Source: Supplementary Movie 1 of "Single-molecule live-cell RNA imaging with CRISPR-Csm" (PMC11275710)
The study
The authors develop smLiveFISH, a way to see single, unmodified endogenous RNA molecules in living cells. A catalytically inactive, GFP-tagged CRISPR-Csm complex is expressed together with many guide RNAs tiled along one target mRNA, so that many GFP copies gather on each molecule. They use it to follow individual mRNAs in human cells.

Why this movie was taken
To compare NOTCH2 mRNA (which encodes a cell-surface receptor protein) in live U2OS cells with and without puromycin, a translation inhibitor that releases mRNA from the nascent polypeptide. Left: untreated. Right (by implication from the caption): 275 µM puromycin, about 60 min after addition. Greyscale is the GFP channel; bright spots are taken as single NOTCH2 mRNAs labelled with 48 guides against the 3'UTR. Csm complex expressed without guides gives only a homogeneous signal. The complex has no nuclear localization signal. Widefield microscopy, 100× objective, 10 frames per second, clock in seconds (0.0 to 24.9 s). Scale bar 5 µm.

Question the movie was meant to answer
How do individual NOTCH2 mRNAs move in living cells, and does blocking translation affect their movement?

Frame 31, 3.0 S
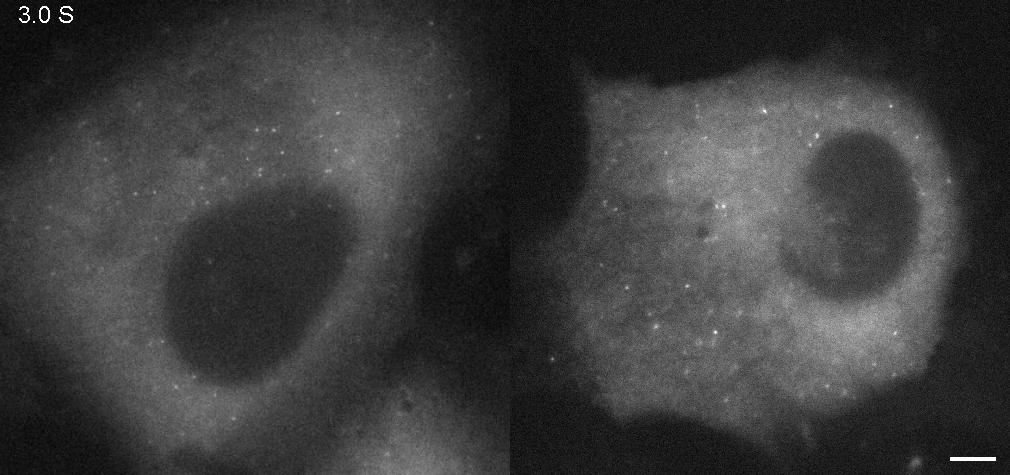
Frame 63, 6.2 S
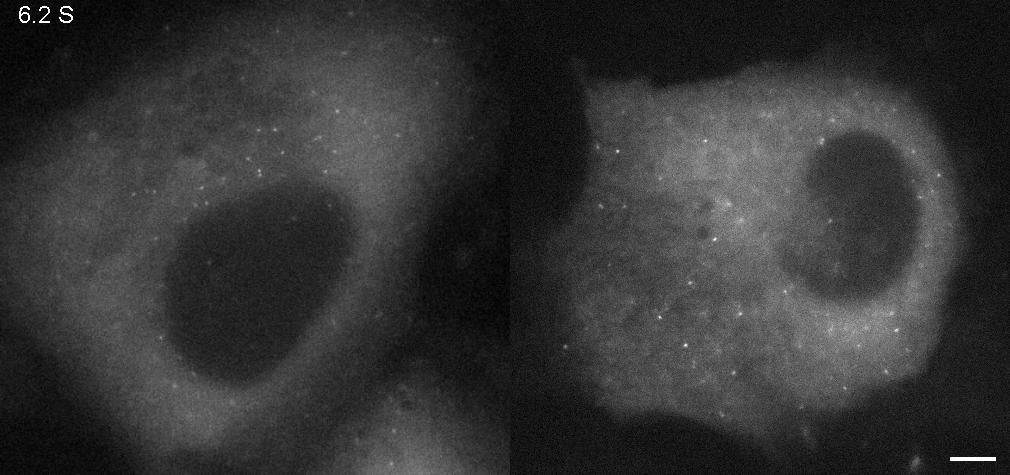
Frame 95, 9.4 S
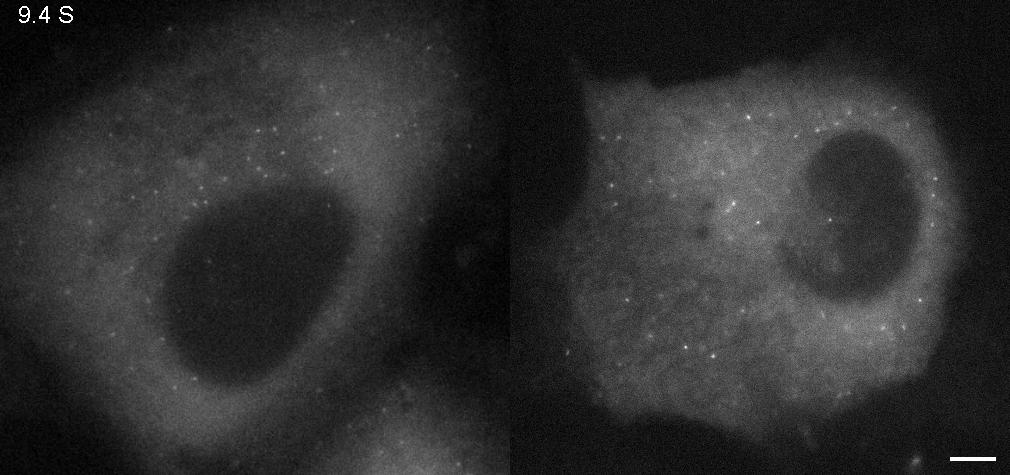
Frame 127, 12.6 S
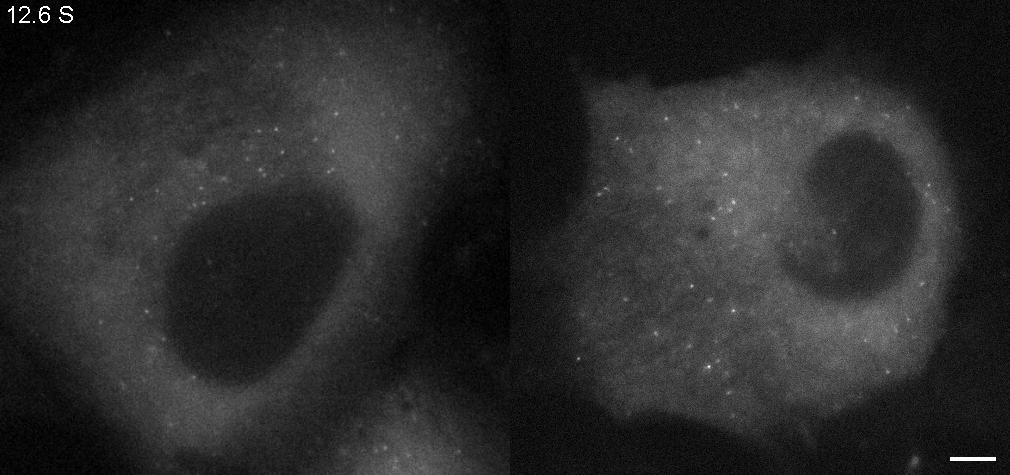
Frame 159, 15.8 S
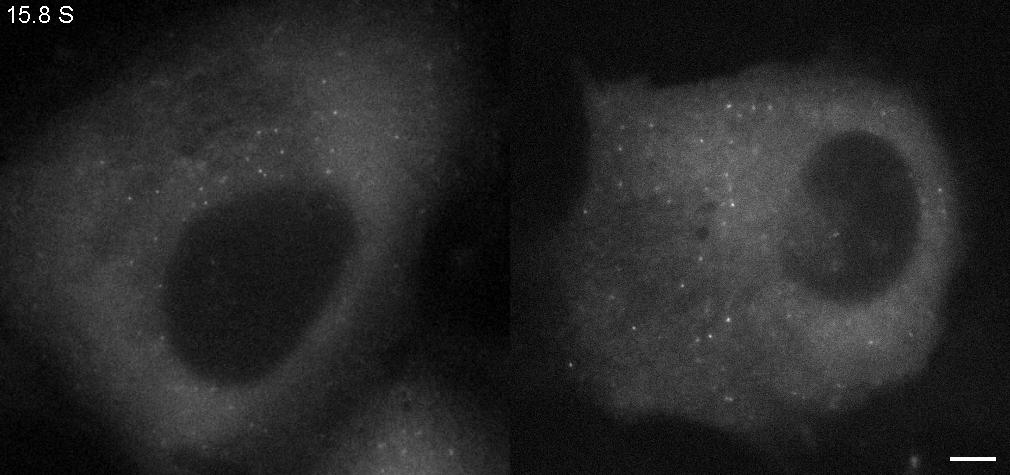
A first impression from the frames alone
A bright NOTCH2 mRNA creeps slowly toward the nucleus, then stops for over 10 s, with translation blocked. Seen: across the sampled frames, the brightest point beside the vacuole-like bodies shifts nearly one way, about 1.4 to 1.5 µm toward the nucleus between about 0.7 and 8.5 s. It then keeps its place within a few tenths of a micron to about 19.9 s. The vacuole-like bodies stay put, so cell drift is not the cause. The earlier notes called this group simply still. Inference: about 0.2 µm per second with little back-and-forth is slower and steadier than this cell's free mRNAs, and it resembles the creeping mRNA in the untreated cell. The mRNA may ride on a slowly moving organelle or ER element through a contact that does not need nascent chains. Neighbours crowd this site early on, so a handover between molecules is possible.

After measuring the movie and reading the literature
One slow mRNA drifts, parks, then drifts back
In one cell with protein synthesis blocked, a single NOTCH2 mRNA spot drifted about 1.5 µm roughly towards the nucleus over 7 s, stayed almost still for at least 7.5 s, then probably drifted back nearly 1 µm, which fits a molecule whose loose hold on some unseen structure changes better than one being carried to the nucleus.

What decides the cause was not available: there is no ER, lysosome, microtubule or translation marker, and only one puromycin-treated NOTCH2 cell. Everything below concerns one spot.

The sighting is real. A bright spot beside the upper vacuole-like body can be followed at 10 Hz without a step above 2.1 px up to frame 205. It is nearly still for 2 s, moves 1.47 µm between frames 21 and 90, mostly along x and about 39 degrees off the line to the nuclear centre, then holds within 0.06–0.09 µm for 7.5 s and more loosely afterwards. The nucleus, vacuoles and adjacent cytoplasm barely move during the creep. Its brightness is that of an ordinary spot in this cell, and median normalised flux is steady as its width changes, which suggests defocus rather than exchange.

The first reader's window ended at frame 200. From there to 235 the spot goes back 0.96 µm. It is dim and the fit jumps by up to 6.3 px, so identity is less secure. A slow excursion, a hold and a probable return is the fairer summary.

Directed movement is not established. Steps are uncorrelated below half a second. Correlation over 1–2 s gives p 0.016–0.07, and net movement p 0.02–0.14 with the spot's own D, or 0.54 with the paper's slow D. About one in 17 tracks would reach p<0.05 by chance. The same test does detect MAP1B runs.

The change of confinement is better supported. Creep plus hold does not fit one diffusion coefficient (p about 1e-4 to 5e-4; 0.0095 after correction over 19 tracks). Such a tight hold occurs in 1 of 25 in-cell puromycin tracks against 24 of 25 untreated. Against this, step diffusion in the two phases has overlapping intervals, windows were chosen after the fact, and 1 of 16 untreated tracks also passes the ratio test. I favour a changing hold on an unseen structure at 55%; patchy crowding is the main rival.

The paper reports a residual slow fraction of 0.34 in this cell and maps a low-diffusivity patch at about this place, but not the path or the switch. Slow residual mRNAs in puromycin and ribosome-independent retention at the ER are known. What remains new is one example of a spot moving between two known states, worth a two-colour check.

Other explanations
1. Ordinary slow diffusion through patchy crowding, chance straightness (28%). For: creep D about 0.02 µm²/s is below the paper's puromycin slow component (0.034); walks at 0.034 cover a median 1.6 µm in their best 7 s. Against: the hold is too tight for one D.
2. Motor transport towards the nucleus, or a ride on a moving organelle (10%). For: 6 of 7 one-second x-steps positive, correlation rises at 1.5–2 s. Against: 0.2 µm/s is well below the paper's 1.3–1.5 µm/s MAP1B runs; probable reversal; visible vacuoles do not co-move. A slow unseen carrier is not excluded.
3. Residual translation or a ribosome still on the translocon: not excluded; one possible nature of the hold under the best explanation, not a separate motion.
4. Handover between spots during frames 1–205 (about 4%): against it, 10 Hz track with no step over 2.1 px and steady median flux. After 205 a swap is more possible (about 25%, judgement).
5. Drift, flow, bleaching, scaling (3%): nucleus, vacuoles and adjacent texture are still in the creep. Peak saturation at 255 in early frames affects amplitude, not path.

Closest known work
NEAREST, opened (passages): PMC12727531. U-2 OS, single secretome mRNAs with an ER marker: confined when translating (mean MSD at 1 s 0.011 µm²); after puromycin mean 0.097, 79% above the 0.055 cut-off, so about 21% remain slow; non-translating puncta move along the ER. Same: residual slow mRNA in puromycin; our spot goes from 0.086 to 0.016. Left as new: only that one unmodified NOTCH2 mRNA spot passes between the two within one puromycin recording; not described in the passages read.
PMC3362647 (opened, passages): about half of ER mRNA stays on the ER after puromycin + EDTA or homoharringtonine. Same: nascent-chain-independent retention. Different: extracted, fixed or fractionated cells, no motion.
PMC9217131 (opened, passages): ER association defined by D<0.06 µm²/s plus ER overlap; XBP1 tether depends on the ribosome–nascent chain. Different reporter; our track has no marker.
PMC6890474 (search result only): RNA granules ride on lysosomes via annexin A11.
PMC10088059 (search result only): ER contacts and P-bodies.

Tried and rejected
- Drift or local flow: nucleus registration, vacuole centroids, block-wise texture matching.
- Handover to frame 205: montage, kymographs, flux, largest step 2.1 px.
- Bright granule: flux about 1.3 times the median.
- Sustained directed transport: weak here, strong in MAP1B controls.
- Likeness to a creeping mRNA in the untreated cell: which spot the first reader meant is not given; the two farthest-moving untreated tracks (0.93 and 1.22 µm in 7 s) match diffusion, p 0.38 and 0.87.
- Withdrawn from my first draft: two other tight tracks at (863,442) were treated as faint cell spots; they are debris outside the cell (background 23 against 18 outside and 97 inside).
- Automatic linking breaks at frame 178; later positions rest on the seeded fit.

